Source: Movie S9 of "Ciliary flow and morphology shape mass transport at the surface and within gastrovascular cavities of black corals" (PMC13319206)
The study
The authors compare two black corals from Gran Canaria, the unbranched, whip-like Stichopathes sp. and the bushy Antipathella wollastoni. They ask how colony shape and surface cilia relate to water movement and exchange, outside the animal and inside its gastrovascular system.

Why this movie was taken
It is part of the look inside the living coral, here a tentacle of Stichopathes sp. A fragment of about 1 cm was submerged in seawater in a thin chamber on a glass slide and filmed by transmitted light microscopy with a high-speed camera. The image is greyscale with a single panel and no fluorescent marker; no ciliary inhibitor is mentioned for it. The paper used non-motile Nannochloropsis microalgae (2-3 µm) as tracers; that they are the particles in this clip is not stated. High-speed recordings in the study ran at 420-720 frames per second, but this clip's rate, playback speed and scale are not given. Many frames are repeats, and the field of view differs between first and last frames.

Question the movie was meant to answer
Is there any movement of material inside the tentacle, and if so where and in what direction?

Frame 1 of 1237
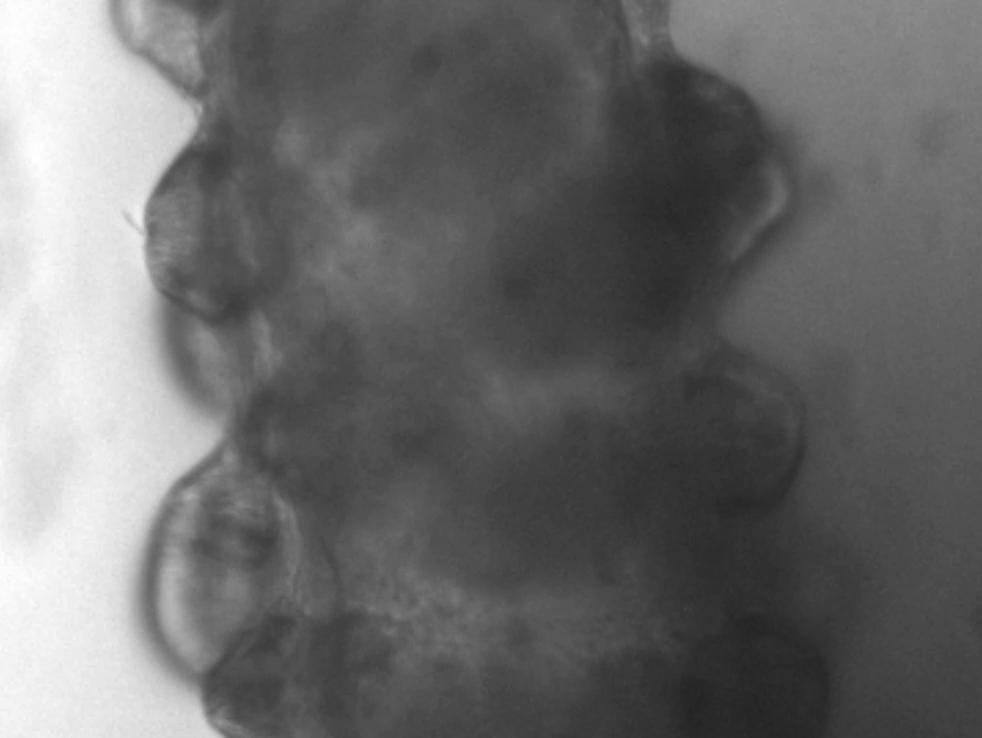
The tentacle of this *Stichopathes* polyp is a living, hollow tube: an outer epidermis, a thin mesoglea, and an inner gastrodermis around a lumen. In anthozoans this lumen opens into the polyp's gastric cavity, and in a black coral colony the polyps are linked, so fluid inside a tentacle could carry food, dissolved gases and wastes between tissues. With no heart, a cnidarian can move that fluid by beating gastrodermal cilia or by contracting the body wall. The movie probes whether anything travels in the tentacle and along which path.

The epidermis bulges into rounded warts along both flanks, separated by narrow valleys. These are probably batteries of stinging cells, as in other black corals; fine striations perpendicular to the surface of one wart fit tall, packed epidermal cells or cnidae. A hair-like process projects from the same wart and could be a cilium, a sensory cone or a discharged thread.

The tissue is intact, but its thick core absorbs and scatters the light, so neither the lumen's walls nor its cilia are resolved. Paler inner patches may be lumen or simply thinner tissue. A single frame cannot reveal transport; displacement of internal grains relative to the warts would.

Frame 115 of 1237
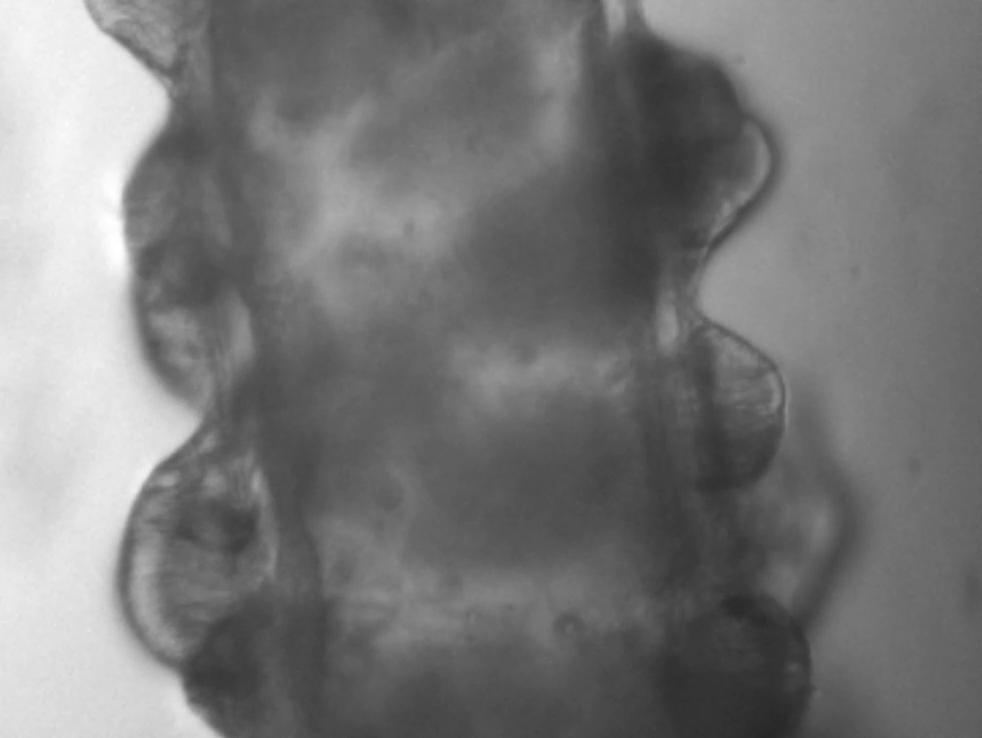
Fluid inside the tentacle is already moving, and in two directions. Dark bodies pass one after another along the middle of the paler core, toward the pair of dark warts that lies just beyond the large wart, while the wall creeps slightly the other way. One ring-like body near the opening hair-bearing wart does something different: it drifts sideways to the nearer flank, then travels along that flank away from the dark pair. Its turn begins well before the sharpest change of focus and is followed through it, so refocusing does not explain it. A fast midline stream with slower return beside the wall fits a circulating lumen, probably driven by gastrodermal cilia, which are not resolved.

The tentacle keeps its calibre to within about 1%, and its warts keep their spacing, so the body wall shows no contraction that could be pumping.

The focal plane moves deeper: the hair fades, while the large wart farther along the same flank sharpens and shows perpendicular striations, as expected of tall epidermal cells or packed cnidae. Dark longitudinal bands now line both flanks inside the warts, probably mesoglea with gastrodermis or longitudinal muscle, and bound the likely lumen.

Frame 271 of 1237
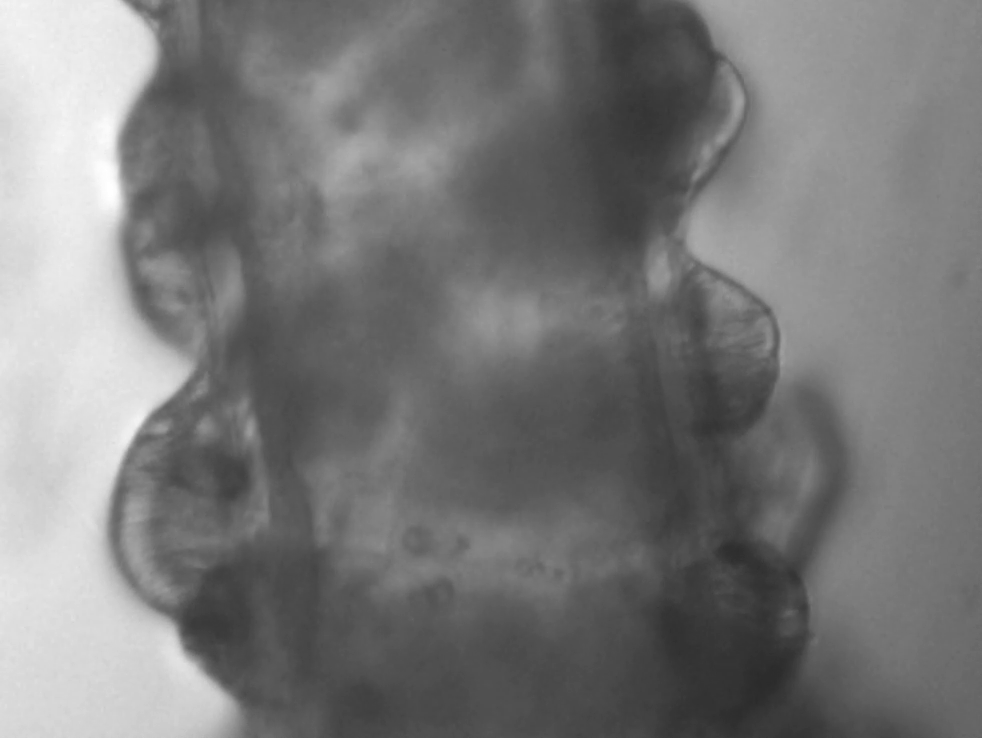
The lumen carries a sustained stream of loose bodies toward the dark wart pair throughout this interval. Single bodies and small clumps follow one another down the middle of the pale core, at more than one level of the tentacle and often on nearly parallel paths. They typically cover the distance from the small wart to the large striated one in about 60 to 70 frames. Their movement is independent of the wall, which drifts the other way, so the core is an open, fluid-filled space and the tentacle is not simply carrying them.

A few bodies go the opposite way. The ring-like body seen earlier continues along the nearer flank, and fainter bodies near the far flank may also move back, so return flow probably runs beside the walls or at another depth.

The late shift carries the warts on both flanks together, and specks in the water outside quicken in the same direction, so the tentacle was displaced, partly with its surroundings, rather than contracting. Calibre stays constant while traffic continues, which favours gastrodermal cilia over squeezing, though none is resolved. The bodies may be shed cells, food debris or clumped algae. Which end is the tip remains unclear.

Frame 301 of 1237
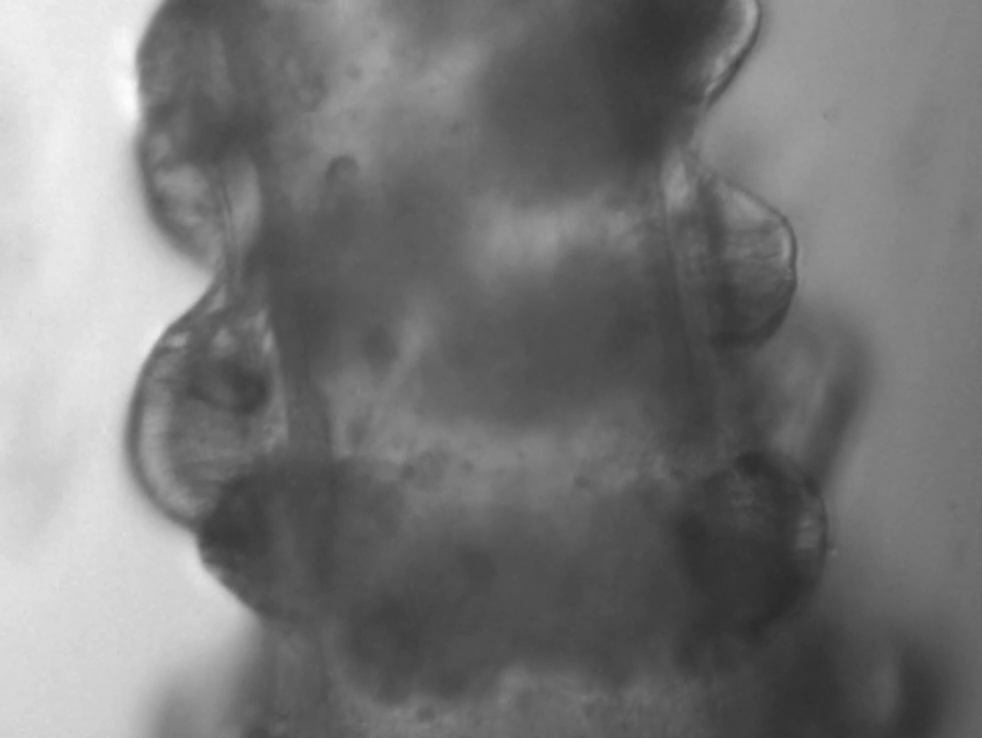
Material is travelling lengthwise through the lumen, now traceable at two levels of the tentacle. A dark clump beside the large striated wart advances toward the neighbouring pair of dark warts, overtakes a ring-like body and fades from focus. Farther back, another rounded body moves the same way. Both advance while the tentacle itself shifts bodily in the opposite direction, so they are not simply carried along by it.

The ring-like body barely advances relative to the warts, so it is either in slower fluid or held near the gastrodermis. Back at the level of the small wart, several small ring-like bodies lie close to the inner band of the nearer flank. As the interval ends they creep away from the dark pair while the large rounded body passes them going forward. Midline and near-wall fluid therefore move in opposite senses at the same level, as expected of a circulation within a tube that is closed at its tip.

The warts keep their spacing and the tube its calibre, so local squeezing does not explain the transport. Beating gastrodermal cilia remain the likeliest driver, but contraction outside the field could also push fluid through. Base and tip remain unidentified.

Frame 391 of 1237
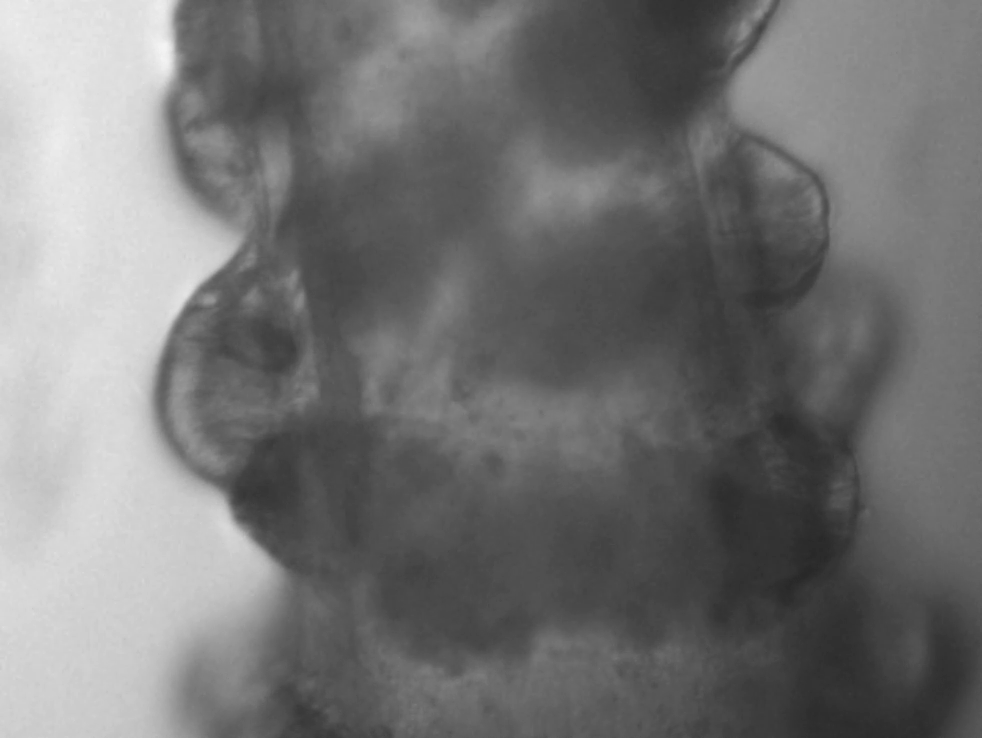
The lumen carries a repeated supply of material along its middle instead of the odd drifting particle. A compound clump of rounded bodies passes beside the large striated wart toward the dark pair and is soon gone. Another rounded body then appears level with the large wart and advances stepwise toward the same pair, parallel to the dark longitudinal band. The tentacle meanwhile shifts slightly the other way, so the movement is not borrowed from the wall. Similar bodies follow nearer the far flank.

Fluid next to the nearer flank behaves differently. At the start, ring-like bodies level with the small wart are still edging back, away from the dark pair. Beside the large wart, a clump and a ring-like body hover close to the inner band for roughly twenty frames while others stream past. The ring-like body I took to be attached was therefore loose and in slower fluid.

The tube keeps its calibre and the warts their spacing as material passes. Continuing traffic without local squeezing fits a gastrodermal ciliary current better than a single contraction elsewhere, though no cilia are resolved. Such a current could distribute food and dissolved gases along the tentacle.

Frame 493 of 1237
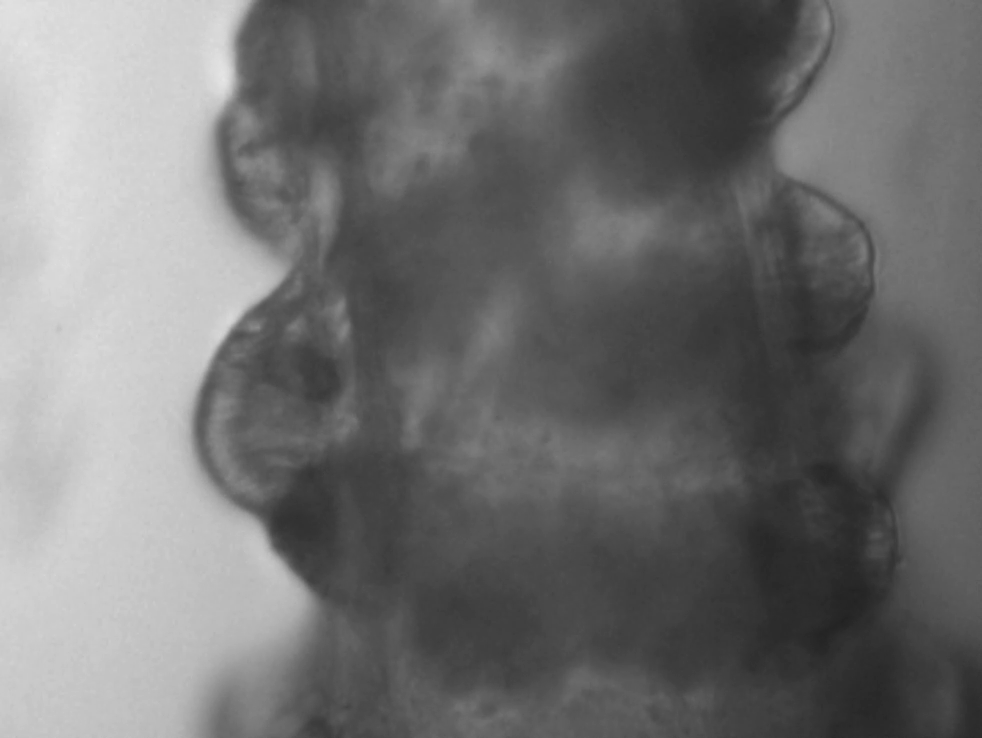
The midline stream keeps running toward the dark wart pair although the tentacle has reversed its own drift. The wall now creeps the same way as the bodies, but only about a tenth as fast, so it cannot account for their advance. Bodies slip from the pale band past the large striated wart one after another, at a pace close to the earlier one, and others pass along the far side of the lumen beside the dark pair. The traffic looks patchy because bodies show against pale tissue and are lost behind dark tissue.

Return movement is also present. Near the far flank, a rounded body in the pale cross-band level with the small wart creeps away from the dark pair. Faint bodies along the nearer inner band, level with the large wart, also slip backward. The earlier picture of one-way supply thus holds for the middle of the lumen but not for its margins.

The two flanks shift by slightly different amounts as the tentacle starts to tilt. Calibre and wart spacing are kept, and no squeezing wave accompanies the flow. A gastrodermal ciliary current remains the likeliest driver, still unseen.

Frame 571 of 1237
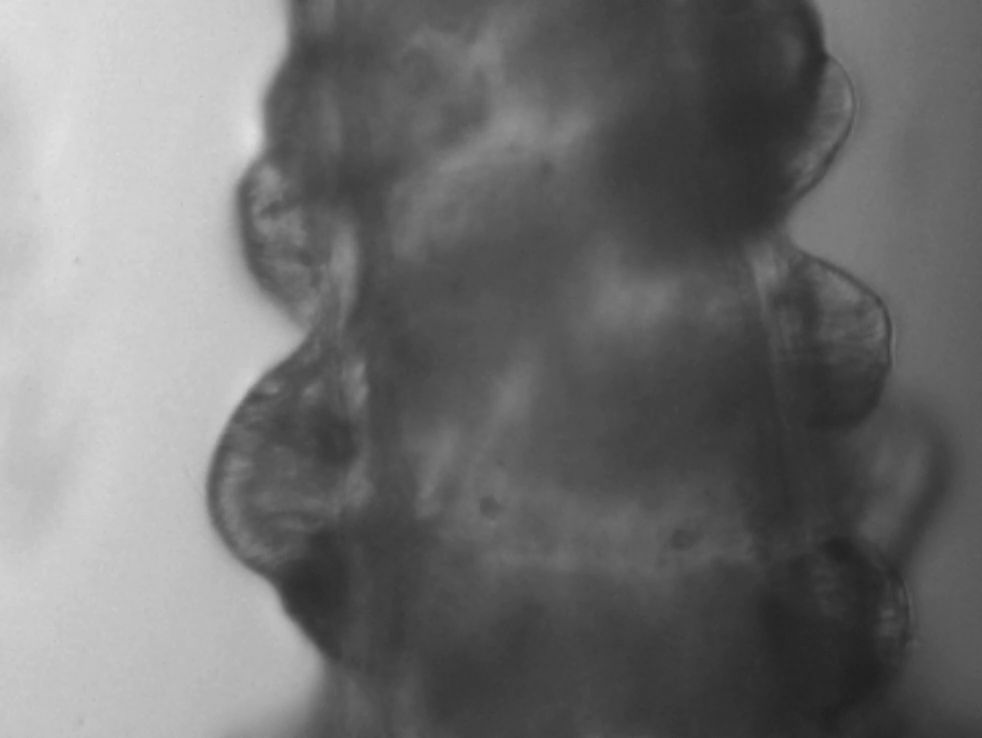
Fluid inside the tentacle keeps streaming toward the dark wart pair. Successive bodies pass the large striated wart along the middle of the lumen, several times faster than the wall is drifting in the same direction, so the current is real and not an effect of the tentacle's own movement.

One body shows how the two directions are joined. Level with the small wart, it first advances with the stream, then veers sideways to the nearer inner band and edges back, away from the dark pair. A body leaving the fast midline is thus taken up by slower fluid beside the wall, which fits a recirculating eddy and explains why neighbouring bodies can seem to move inconsistently.

The bodies show mainly in the pale cross-bands and vanish where the core is dark. Those dark patches are probably thick stinging-cell batteries on the tentacle's near or far face, so some losses may be bodies passing behind opaque tissue.

The warts drift together as the tentacle tilts, with no narrowing, so local squeezing remains unlikely. Gastrodermal cilia are the best guess, still unresolved.

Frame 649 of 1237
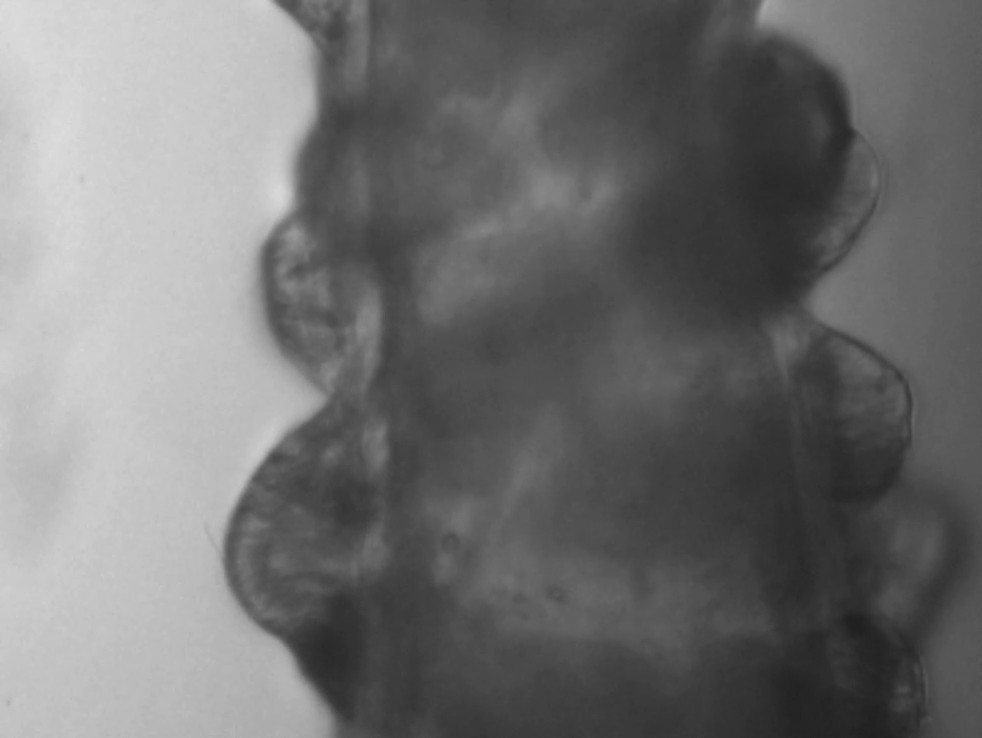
Suspended material streams at two levels of the lumen, which supports one continuous cavity running past the dark patches. In the pale region level with the small wart, and again beside the large striated wart, bodies advance along the middle toward the dark pair. They move several times faster than the wall, which drifts the same way.

The nearer inner band carries slower, opposite movement. Late in the interval a ring-like body appears beside the large wart, close to that band, and slips back away from the dark pair while the wall edges forward. It is therefore neither attached nor keeping pace with the wall. Forward flow in the middle and return beside the gastrodermis again lie side by side.

A hair-like process now projects from the large striated wart. It is not the one seen at the start, which belonged to another wart farther back on the same flank. More than one battery therefore bears such a process, visible only when its plane is in focus.

The tentacle drifts as a unit toward the dark pair, tilting slowly, without squeezing. Gastrodermal cilia remain the likely, unseen driver.

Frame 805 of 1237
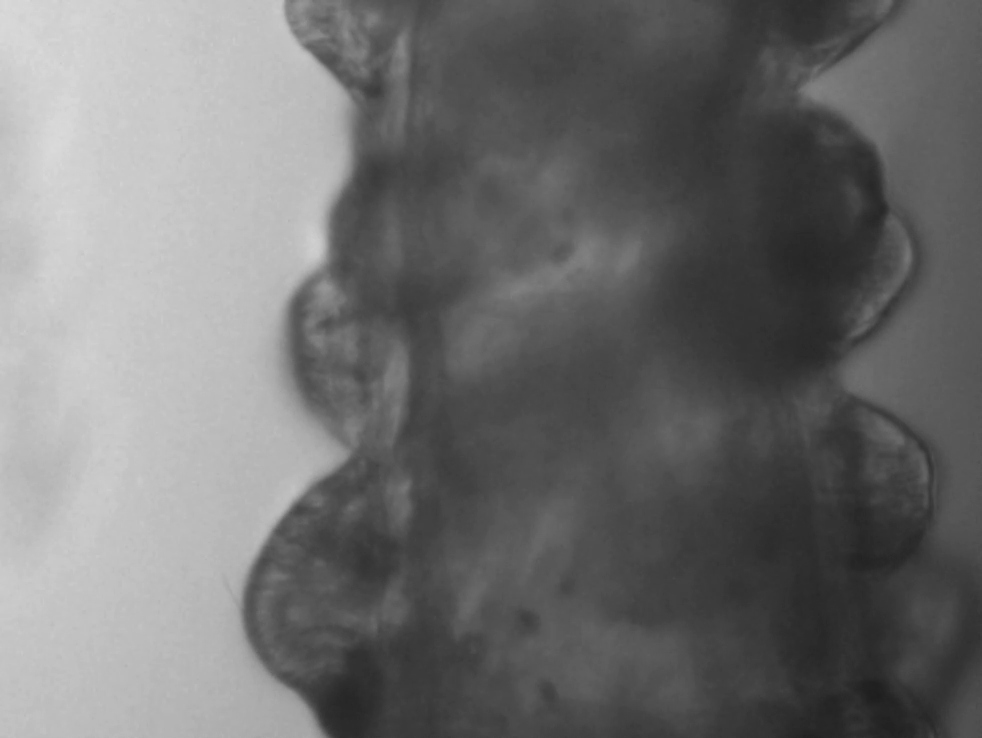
The lumen's two-way circulation shows in a single body. A ring-like body beside the large striated wart creeps back along the nearer inner band, slows, turns inward, and is then swept toward the dark wart pair along the middle of the lumen. Near-wall and midline fluid are therefore connected, and material can pass from one to the other within the tentacle.

Around it the forward stream continues. Many bodies pass the large wart toward the dark pair at similar speeds, both while the tentacle slips back midway and while it drifts forward again, so the current does not depend on the tentacle's own movement. A sustained gastrodermal ciliary current explains this better than random stirring, though no cilia are resolved.

As focus shifts midway, the dark wart overlapping the small one sharpens while the small wart blurs. Its surface bears a hair and fine short projections, probably cnidocils or epidermal cilia, whose beating cannot be judged. By position it is the wart that bore the hair at the start. The warts therefore sit at different depths around the tentacle, so overlapping batteries hide parts of the lumen. The tube shows no squeezing.

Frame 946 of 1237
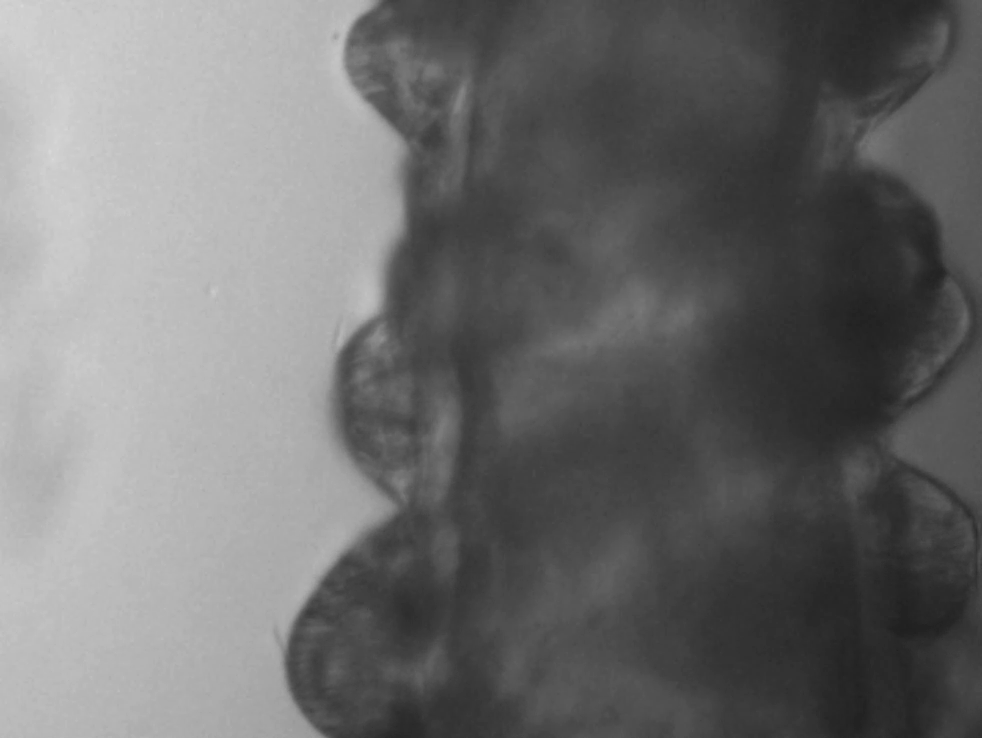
Bodies continue to stream past the large striated wart toward the dark-wart end, moving much faster than the wall drifts. They are harder to see as this part of the tentacle approaches the edge of the view, so fewer distinct bodies need not mean a weaker supply.

Farther back, a clump crosses the pale band with the stream and then leaves it. It slides sideways to the nearer inner band above the small wart and, late in the interval, begins to edge back along the wall. Smaller bodies beside the band do the same, including level with the large wart. This repeats the pattern of midline advance, turn and slower return, which lets fluid recirculate within the tentacle.

Outside, specks move steadily past the small wart in the direction opposite to the midline stream. Outside and inside are therefore separate currents; epidermal cilia or bulk chamber flow could carry the specks.

The small wart sharpens and a hair-like process shows at its edge, consistent with a sensory process or cilium coming into focus. The wall drifts and tilts without squeezing, so gastrodermal cilia remain the likeliest, unseen driver.

